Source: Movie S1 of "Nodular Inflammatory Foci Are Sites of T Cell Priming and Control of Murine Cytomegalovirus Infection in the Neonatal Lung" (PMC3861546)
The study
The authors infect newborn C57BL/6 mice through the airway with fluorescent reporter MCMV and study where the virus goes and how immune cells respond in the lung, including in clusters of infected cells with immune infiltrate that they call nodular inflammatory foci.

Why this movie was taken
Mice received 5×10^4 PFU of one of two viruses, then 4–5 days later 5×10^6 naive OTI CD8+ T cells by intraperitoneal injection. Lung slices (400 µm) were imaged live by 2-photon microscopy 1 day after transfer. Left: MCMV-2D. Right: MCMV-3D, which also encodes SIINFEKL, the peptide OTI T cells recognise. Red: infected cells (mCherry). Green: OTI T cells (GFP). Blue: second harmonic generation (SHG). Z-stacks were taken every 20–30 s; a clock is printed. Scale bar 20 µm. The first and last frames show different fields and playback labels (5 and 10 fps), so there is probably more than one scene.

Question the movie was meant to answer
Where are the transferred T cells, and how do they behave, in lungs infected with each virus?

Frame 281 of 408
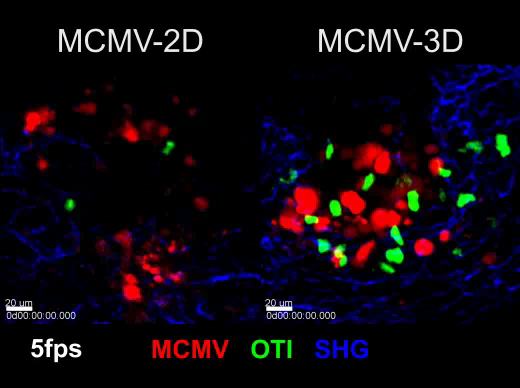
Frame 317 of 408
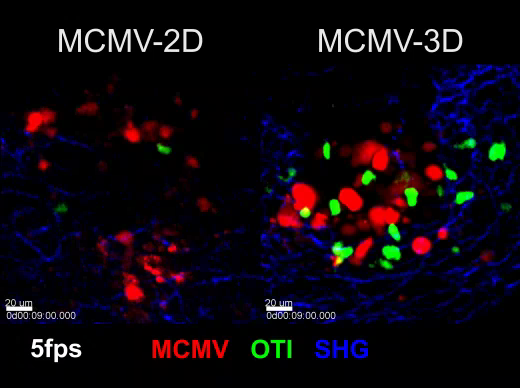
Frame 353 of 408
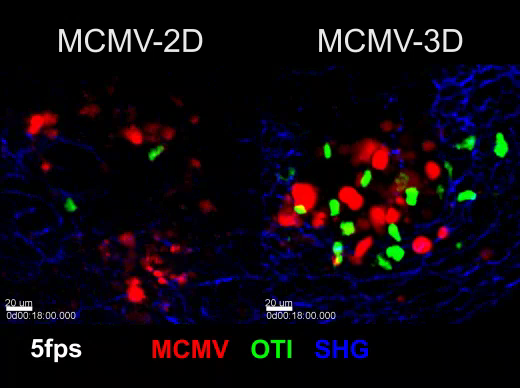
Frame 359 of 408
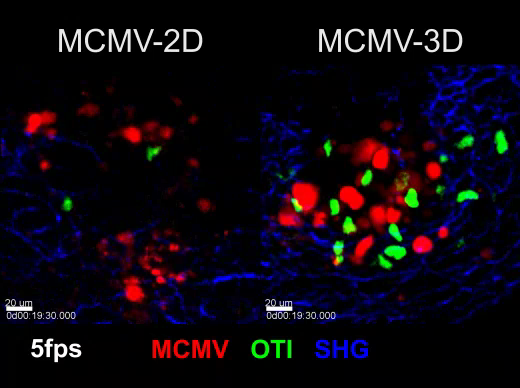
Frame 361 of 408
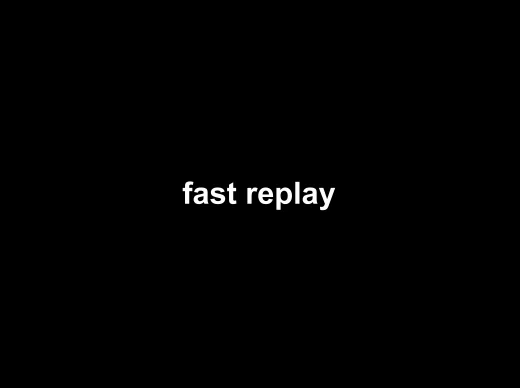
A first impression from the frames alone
The OTI cell described as loyal to one target appears to change sides between two infected cells. Seen: from 0 to 3 minutes the mCherry overlap is at the end of the OTI cell that faces the smaller neighbouring infected cell. From about 5 to 9 minutes the overlap shifts, and the OTI cell rounds up over the largest infected cell. From 15 to 19.5 minutes it flattens into a crescent along that cell. Inference: this may be a handover from one target to another with reorientation in between, not one stable contact as the summary said. A polarised T cell spanning two targets and choosing one would show how contacts are decided inside a focus.

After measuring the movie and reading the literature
One T cell's overlap shifts between infected cells
In a flattened lung movie, one transferred T cell of the many followed first overlaps a small virus-infected cell and then, within about a minute, overlaps its large neighbour instead; slow crawling through a crowded spot explains this as well as a real change of target does.

What cannot be tested comes first: the movie is a projection with no depth, no signalling reporter and no label for antigen-presenting cells. Contact, cause and choice of target are therefore untested. What follows concerns one T cell.

The projected change is real. The clip contains 40 time points 30 s apart. After drift correction the cell overlaps both infected cells at time zero, then only the small one from 1.5 to 5 min. At 6.0 min it spans both (20 pixels on the small cell, 8 on the large); at 6.5 min the counts are 0 and 33, and it never returns. Twelve threshold pairs agree. It then rounds up, lies inside the outline of the large cell at about 12.5 min, and becomes a crescent only from about 17 min. "One stable contact with the large cell" is therefore wrong in projection.

A handover of contact is a larger claim. It was seen in 1 of 122 tracks, or 1 of the 19 that overlapped red long enough to qualify, and in none in Movies S2 and S3. Scrambling the infected cells in this scene gave 0.5 on average and up to two. Random placement of this cell's own track near infected cells gave a switch in 693 of 3000 trials, 23%. One event is what crowding predicts. T cells here overlapped infected cells no more than in the null (5 against 6.4).

Speed was 1.9 µm/min before and 1.8 after. Against my reading, the changeover step is the fastest of the track at 6.0 µm/min, the cell stretches between both infected cells, and it later bends along the larger. Movie S4 cuts both ways: its upper infected cell, overlapped in projection, is nearly absent from the paired slice, yet overlap with the lower infected cell persists in that slice.

The paper does not report the event. It describes slowed T cells, occasional direct contact with infected cells, and antigen-presenting cells that bridge to infected cells. Figures 6, 7 and 8 were opened and none plots successive infected contacts. The nearest opened paper, PMC7793284, describes serial contacts of primed OT-I cells with MCMV-infected targets in lymph node; only the setting differs.

My conclusion: a true switch of projected overlap in one cell, most likely (about 70%) confined crawling, possibly over an unseen antigen-presenting cell; a physical handover about 22%. The original z-stacks would decide contact; a calcium reporter would be needed for any choice between targets.

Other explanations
1. A physical handover between two infected cells (about 22%). For: sharp change, spanning frame, crescent along B; S4 shows one overlap persisting in a slice. Against: 1 of 19 eligible tracks, no more than the nulls; no z data; direct contact reported as occasional. A choice between targets is a further step with no evidence here.
2. The OTI cell is carried or guided by one APC touching both infected cells. This is a sub-case of crawling, so its probability is inside the 70%. For: Figure 8B, 8E and S4 show bridging APCs. Against: CD11c is not labelled here; untested.
3. One stable contact with B throughout (under 4%). Against: B overlap is 0 from 1.5 to 5 min with a projected gap up to 2.2 px. Processes too dim to see are not excluded.
4. Artefact: drift, bleed-through or two cells mistaken for one (under 4%). Against: drift corrected, red cells stay put, object continuous, neighbours away from red show almost no red, thresholds agree.
Separate point: killing of S. S remains visible at 19.5 min; its area falls 176 to 136 px, partly because the OTI cell overlapped it early, and some other red blobs shrink too. A slow effect on S is not excluded.

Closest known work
Nearest: PMC7793284 (opened, passages): model built on 2-photon data of OT-I T cells with MCMV-3D-ΔvRAP and MVA targets in lymph node; serial contacts, about 12 min each and about 17 min between contacts. Same: OT-I cells, MCMV-infected targets, sequential contacts. Differs: primed CTLs, virus without MHC-I evasion genes, lymph node. Left as new: only a single naive-cell example in a neonatal lung focus with the evasion genes present, seen in projection.
PMC3861546 (source, opened): same focus and cells; confined OTI motion and APC contact, no change of infected neighbour.
PMC10371334 (opened, passages): CTLs make frequent short target contacts in Friend virus infection. Differs: virus, bone marrow, effector cells.
PMC3459186 (opened, passages): review; a T cell touching two kinds of target points its MTOC to the one bearing agonist pMHC. Differs: in vitro, with polarity readout.
PMC6112668 (opened by keyword, no match for live imaging): adult lung foci.
Not opened, abstracts only: PMC9229300, PMC13128127. The primary paper behind PMC7793284 (Halle et al.) did not come up in search.

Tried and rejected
Phase-correlation registration jumped by about 2 px between frames; replaced by integer registration on binarised red.
Handover excess over chance: not found. 1 real against null mean 0.5, max 2; 23% of random placements of the same track also switch. The detector finds the visible case and null cases, but needs tracks of at least 10 time points and overlap of at least 6 px for 4 time points in a row, so brief switches and broken tracks are missed.
OTI enrichment on infected cells in this scene: not found, 5 tracks against 6.4 in the null.
Slowing after reaching B: not found.
S4 projection against slice: the upper infected cell covers 1208-3538 px in the projection and 22-221 px in the slice. OTI overlap in the upper half is partly white CFP/YFP overlap, so those upper overlap counts are not relied on. Lower overlap persists in the slice, for example 3614 against 3467 px.

